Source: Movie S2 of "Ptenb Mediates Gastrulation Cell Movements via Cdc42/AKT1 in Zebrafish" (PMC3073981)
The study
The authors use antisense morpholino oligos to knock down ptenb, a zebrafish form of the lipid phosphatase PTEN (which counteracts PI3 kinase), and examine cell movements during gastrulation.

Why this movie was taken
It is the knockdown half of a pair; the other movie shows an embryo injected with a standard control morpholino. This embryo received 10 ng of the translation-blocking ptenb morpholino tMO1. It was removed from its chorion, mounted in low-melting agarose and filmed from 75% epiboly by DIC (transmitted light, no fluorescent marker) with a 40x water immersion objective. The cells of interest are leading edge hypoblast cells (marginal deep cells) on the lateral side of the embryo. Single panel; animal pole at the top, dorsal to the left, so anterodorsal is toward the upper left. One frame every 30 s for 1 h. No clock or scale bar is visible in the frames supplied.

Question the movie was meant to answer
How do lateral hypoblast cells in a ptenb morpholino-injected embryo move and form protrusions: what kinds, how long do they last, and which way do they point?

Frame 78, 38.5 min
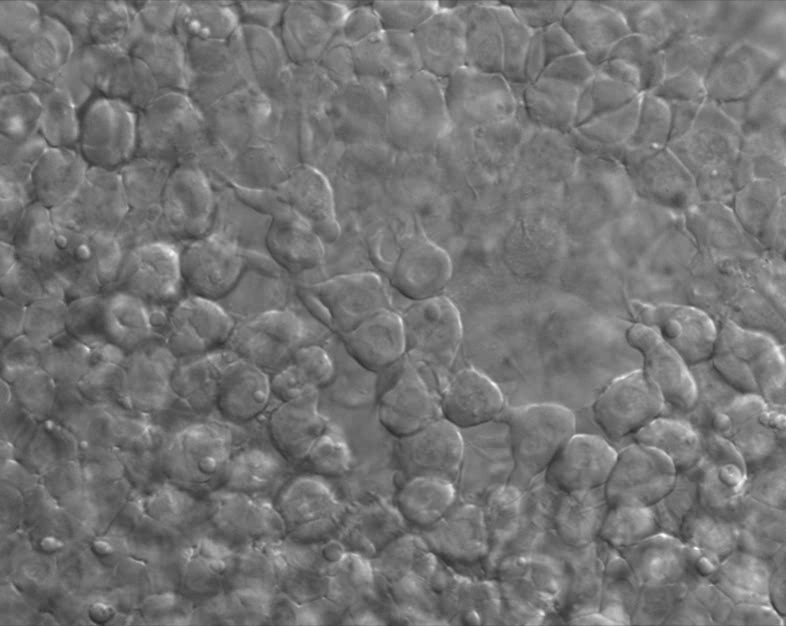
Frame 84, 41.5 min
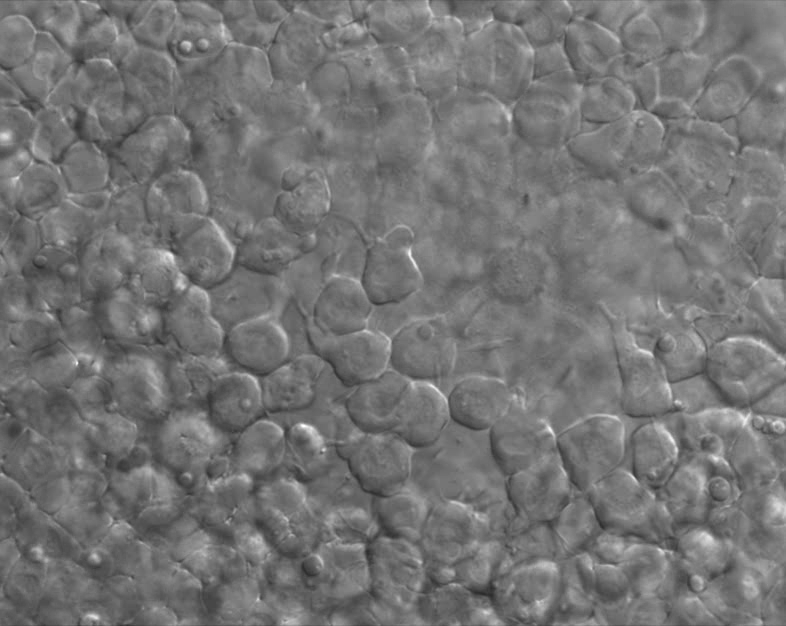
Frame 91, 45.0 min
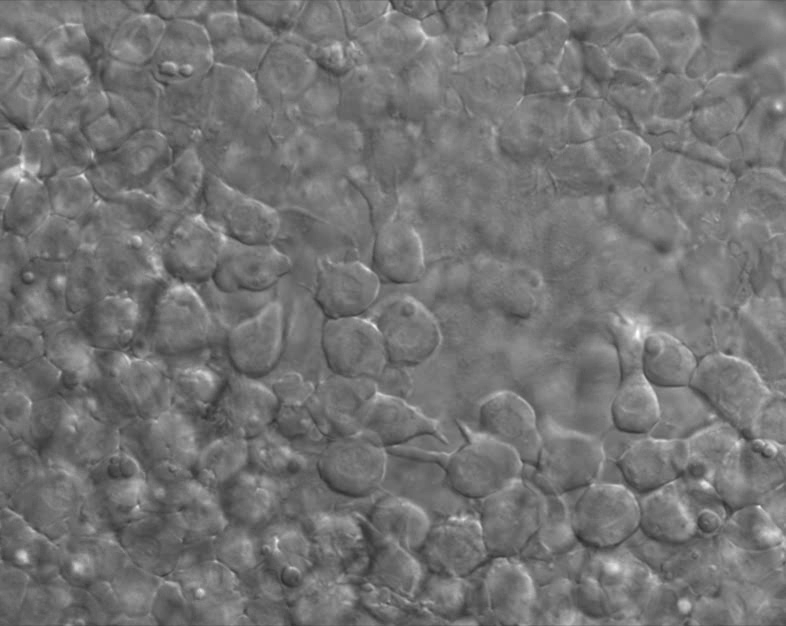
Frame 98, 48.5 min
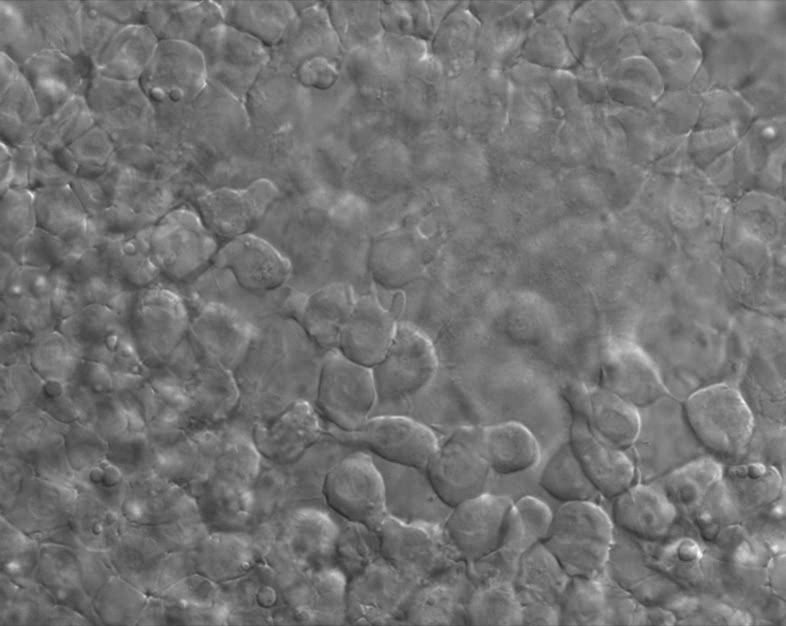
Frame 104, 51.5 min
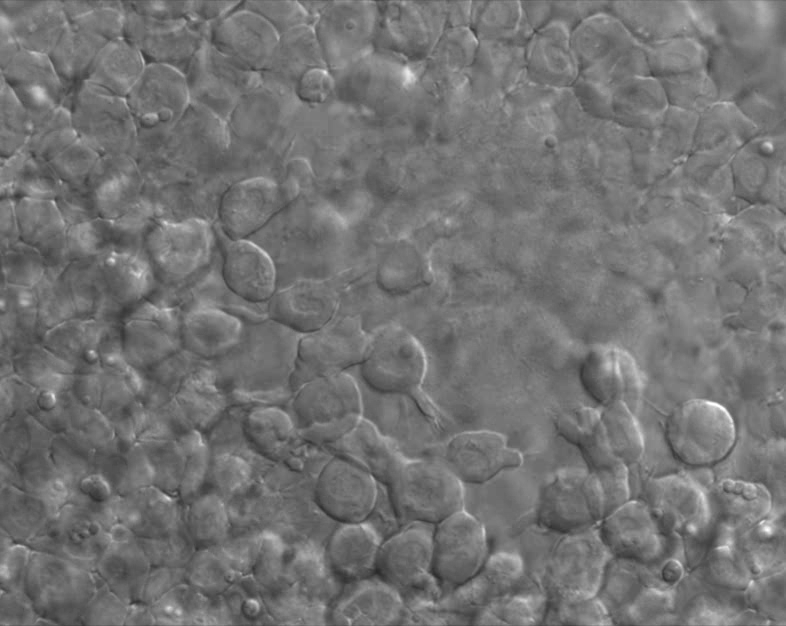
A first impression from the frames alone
The hypoblast front tilts, becomes concave and splits into dorsal and ventral groups, although individual cells remain motile. Seen: a fairly continuous, uneven row at 0 min becomes a diagonal front by about 25-38 min. It then becomes concave, with a widening cell-free bay between a dorsal group that moves dorsally and a ventral group that lags vegetally. Cells keep protruding and taking steps throughout, so a general loss of motility does not explain the opening. Inference: the defect, if there is one, may lie in lateral cohesion or in unequal advance along the front, not in protrusion itself. The earlier summary reports that the control front stays more closed, but that is one embryo against one, and the focal plane also seems to shift late.

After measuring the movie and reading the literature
Widening gap mostly reflects focus and normal flow
The growing clear bay in this one knockdown embryo is real as a picture, but cells of an overlying layer move into it and blur, and tracked front cells spread apart less than in the single control embryo, so it is not evidence that the cell sheet tears, although one focal plane cannot show whether deeper cells are missing there.

What cannot be tested comes first: with one focal plane and one embryo of each kind, no measurement here can show whether hypoblast cells are missing from the bay, or whether Ptenb matters to it.

At 75% epiboly the lateral hypoblast crawls between yolk and epiblast. The first reader saw the hypoblast front of a ptenb-morpholino embryo tilt, become concave and split, and suggested a cohesion defect.

The picture is there. A smooth bay widens over frames 76-121 while cells keep protruding. The largest smooth patch reaches about 7.5% of the field, against at most 1.4% in the control. One trough cell is carried vegetally, deepening the bay by roughly 50 px.

The split is not special to the knockdown. In the morphant, 6 of 14 seeded front cells could be tracked reliably; all 8 dorsal-ventral pairs spread, by 21 px (7%) on average. In the control, 6 of 14 cells passed and all 9 pairs spread, by 61 px (20%). So I withdraw my draft claim, from one pair, that the groups do not separate. They do, modestly, and less than in the control. Cells still join both sides beneath the bay.

The bay is not simply empty. Of sharp animal-side patches tracked over frames 78-121, 22 of 24 that ended in the bay blurred, against 0 of 12 that ended outside. The late bay texture moves vegetally at 4-5 px/min, like those cells. This shows an overlying layer out of focus, not hypoblast filling the bay, and it is partly circular because the bay is the smooth area. In the control 6 of 24 outside patches also blurred.

Three measurements favour the first reader: the bay is larger than in the control, the trough deepens, and late dorsoventral stretch is higher (0.62 +- 0.08 %/min in frames 100-121, against at most 0.39 +- 0.07 in the control). At matched frames 76-100 it is not higher (0.28 +- 0.08 against 0.39 +- 0.07).

The control front is also concave and gappy by frames 80-101. The embryos differ in field position and vegetal carry, and 10 ng tMO1 delays epiboly.

The paper treats protrusions and cell speed only. The nearest opened study, on fak1a, reports impaired lateral migration but no bay in the passages read. What is left as new is a possible deeper sag in one embryo. Interest is low.

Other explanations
(1) Different position, stage or delay, about 20%: the front starts lower in the field and the whole field is carried vegetally at 3.4-4.3 px/min against 0.9-2.5 in the control. Fig 3 shows delayed epiboly at 10 ng tMO1, so equal true stage is not certain. Against: it does not by itself make the front concave. Cannot be tested with one embryo each.
(2) Unequal advance along the front, stronger in the morphant, about 13%. For: steeper late stretch, deeper trough. Against: at matched frames 76-100 the stretch is similar (0.28 +- 0.08 against 0.39 +- 0.07), and tracked pairs spread less than in the control.
(3) Ptenb-dependent loss of lateral cohesion, about 7%. For: larger bay, isolated cells late. Against: 8 of 8 pairs spread, but by less than the control's 9 of 9; gaps also open in the control; no adhesion marker.

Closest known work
Nearest opened: PMC7058935 (passages), fak1a morphants: same kind of DIC recording of lateral hypoblast cells, with impaired migration and direction; its 'gap' is between enveloping layer and deep cells. Left over as new: only a possible deeper sag of the hypoblast front, seen in one embryo. PMC3073981 (source, opened): same movies, protrusions and speed only. PMC6023614 (passages): reduced dorsal convergence of lateral mesendoderm in pitx2c mutants; no front split in the passages read. PMC9473572 (passages): mesoderm speed depends on position in wild type, on the animal-vegetal axis. PMC3008747, PMC2853574: abstracts only, adhesion and layer-coupling defects.

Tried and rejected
Tests needed: (a) do the groups separate more than in the control? Run, a check: they spread, but less than the control. My first-draft claim of no separation, from one pair, is withdrawn. (b) Do patches blur on entering the bay? Run, a check: 22 of 24 against 0 of 12; partly circular, since the bay is the smooth area. (c) Is hypoblast absent from the bay? Cannot be run without z-stacks. (d) Is it specific to the knockdown? Cannot be run with 1 against 1. Frame differences show no splice. Smooth area depends on threshold and focus. Grid velocities mix layers. Eight of 14 seeded cells in each movie failed the <10 px forward-back test and were dropped. A check returned nothing and was rerun smaller.

